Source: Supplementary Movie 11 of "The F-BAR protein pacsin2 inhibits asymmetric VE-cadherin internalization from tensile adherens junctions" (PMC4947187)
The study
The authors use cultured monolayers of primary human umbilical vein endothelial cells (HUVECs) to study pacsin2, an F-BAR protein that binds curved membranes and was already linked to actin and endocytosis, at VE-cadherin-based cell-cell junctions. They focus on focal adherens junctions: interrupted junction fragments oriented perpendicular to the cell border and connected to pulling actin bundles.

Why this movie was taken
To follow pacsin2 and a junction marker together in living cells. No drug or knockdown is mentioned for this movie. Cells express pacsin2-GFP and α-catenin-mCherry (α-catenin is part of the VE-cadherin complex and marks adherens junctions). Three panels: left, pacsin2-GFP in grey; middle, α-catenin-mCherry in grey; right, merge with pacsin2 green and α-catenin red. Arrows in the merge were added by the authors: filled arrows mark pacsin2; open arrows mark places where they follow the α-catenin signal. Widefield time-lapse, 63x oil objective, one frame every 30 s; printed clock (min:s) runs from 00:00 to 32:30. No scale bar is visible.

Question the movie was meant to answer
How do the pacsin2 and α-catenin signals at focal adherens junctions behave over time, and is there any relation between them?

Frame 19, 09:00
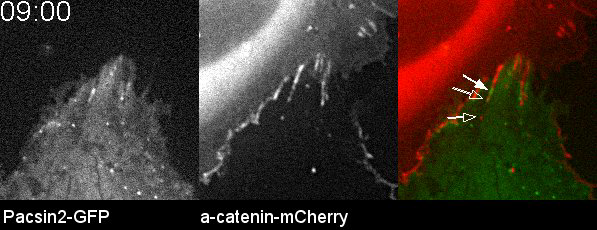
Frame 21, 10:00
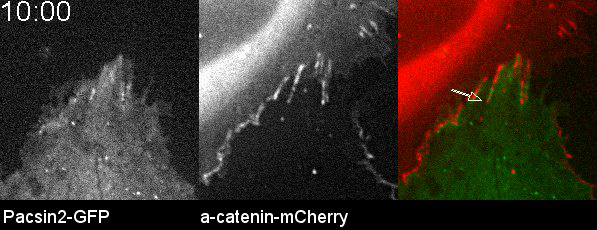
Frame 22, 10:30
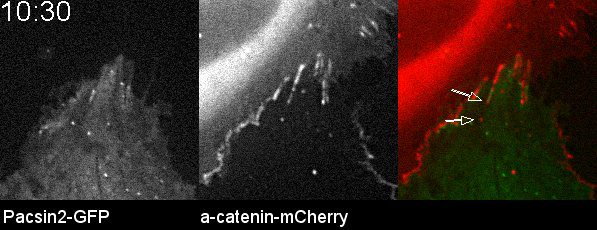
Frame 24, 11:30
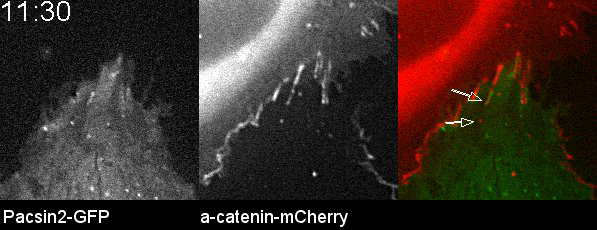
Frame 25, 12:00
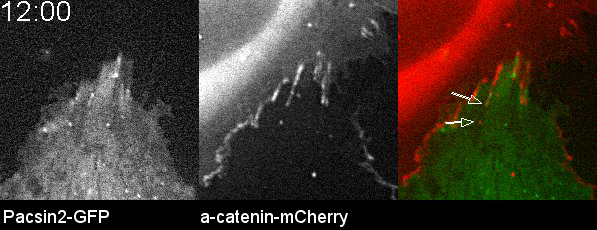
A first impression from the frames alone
Inward motion switches on at about 08:00–10:00 at several separate sites, as the first coat is leaving. For about the first 7–8 min the inner end of the arrowed finger and the second free spot hardly move, and the deep bright spot moves only slightly. All then travel inward. The deep spot, far from the contact, appears to speed up over the same minutes and ends about as far inward as the detached spot did. The finger's outer segment does not move until later, which argues against field drift. The notes did not use the deep spot. Inference: a region- or cell-wide contraction or flow begins here, and coat loss at the finger may be one local response. The coat starts to weaken near 06:00, so its loss could also precede or permit the motion.

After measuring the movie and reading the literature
Three junction sites start moving together, not all
In one movie of two touching blood-vessel cells, three α-catenin sites near the contact begin or speed up inward movement at about 6.5–10.5 minutes, but three other spots, including the deep one, do not, and their apparent speed-up is mostly a small shift of nearly the whole image.

The untested part comes first. This is one movie of one pair of cells, with no actin or myosin reporter and no cell-free fiducial. Three other movies gave no comparable event. What follows is timing, not cause.

The first reader saw several α-catenin sites start inward at about 08:00–10:00. Corrected tracking supports this for some sites and not others. The inner end of the arrowed finger changes from 0.26 to 1.09 px/min at 8.5 min. The second free spot, which hovers early on, sets off at about 6.5–8 min and reaches about 3 px/min before slowing near 14 min. A second finger that the reader did not list starts at about 7.5–10.5 min, depending on threshold. Together, 3 of 6 inward-moving objects start within a few minutes, near the contact.

The other three do not. The first free spot, the deep spot and a faint spot move from the first frame and tend to slow. The method recovers a 0.5 px/min step added to the first two, though not a 0.2 step in the deep one. Their raw pulse between 09:00 and 13:00 is shared by 16 of 17 tracked boxes in both cells and channels, including the neighbour's nuclear rim. It adds up to about 3 px. I read it as mostly image shift, but the joined cells may have translated: fast jitter is not shared by the neighbour's spots, one neighbour spot lacks the pulse, the deep spot follows it only weakly (0.25), and the references are partly redundant. The deep spot therefore does not support a cell-wide onset.

Not every finger joins. The right-hand finger's long end retracts outward over these minutes, and the left finger could not be tracked.

The coat had half faded by about 06:00 on the arrowed finger and had dropped by frame 10 on the second, before each moved. Coat then returned to the second finger while it kept moving. Coat loss comes first in 2 of 2 coated fingers, yet coat presence does not stop motion, so causation stays open.

The paper reports the local part: internalization is promoted once pacsin2 dissociates, shown in Fig. 8a. A later paper quantifies PACSIN2 loss at individual internalizing junctions. What remains is a near-coincident start at three neighbouring sites. Separate events that happen to coincide remain possible, because the knots differ by up to four minutes. Tracking several fingers per cell with a fixed fiducial and an actomyosin reporter would decide.

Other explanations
Cell-wide contraction (0.10): A, deep and faint show no onset after correction (3 of 3 against). A weak step (0.2 px/min or less) would be missed in deep.

Independent events that coincide (0.20): each finger and B follows its own timetable. Knot spread of up to 4 min and a different number of speed phases favour it; one cell pair cannot exclude it.

Everything is image shift (0.05): excluded for finger end, B and second finger by size; explains deep and A.

The nature of the common shift is a separate question: stage/field drift about 0.6, the joined cells translating about 0.4. Against drift: fast jitter is shared by borders and fingers (0.43–0.68) but not by neighbour spots (about 0.05), one neighbour spot lacks the pulse (-0.24), and shift speed correlates only 0.25 with deep versus 0.70 with A. The reference is not fully independent: three of its four boxes lie on the same right border. With the rim reference alone, A rises 0.58 to 0.83 between frames 9–17 and 19–27, although its fit at 8.5 min shows slowing. If the shift is biological, more of the motion is shared than I credit.

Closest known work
PMC4947187 (source, opened in passages): same finger, coat loss then inward internalization; no onset times, no comparison of sites.
PMC13404086 (opened in passages, nearest): PACSIN2 over or at trailing ends goes with static or lengthening junctions; SNX9 precedes VE-cadherin internalization with a concurrent PACSIN2 drop, per-junction quantification. No synchrony among neighbouring junctions in the passages read.
PMC8110786 (opened in passages): gradual turnover of asymmetric junctions by small internalization events.
PMC3946293 (search opening only): VE-cadherin trans-endocytosis.
Left as new: near-coincident start at 3 sites in one cell pair.

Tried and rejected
My first version called the shared start an artefact with only the finger end real. It had discarded spot B because its automatic track jumped to the finger, and had not measured other fingers; checks overturned it. B was re-tracked using hand-read anchors from a check, with circles checked by eye, so its track is semi-manual.

Rejected: the first second-finger edge trace, which followed B before frame 21; the envelope switch of the right cluster (crossing strands); the thin right strand track (stuck); border templates that saturated; the failed script.

A coat-as-brake reading is weakened: the second finger moves while newly coated. A second coat on the arrowed finger leaves its inner end at 0.97 px/min, but that coat lies further out.

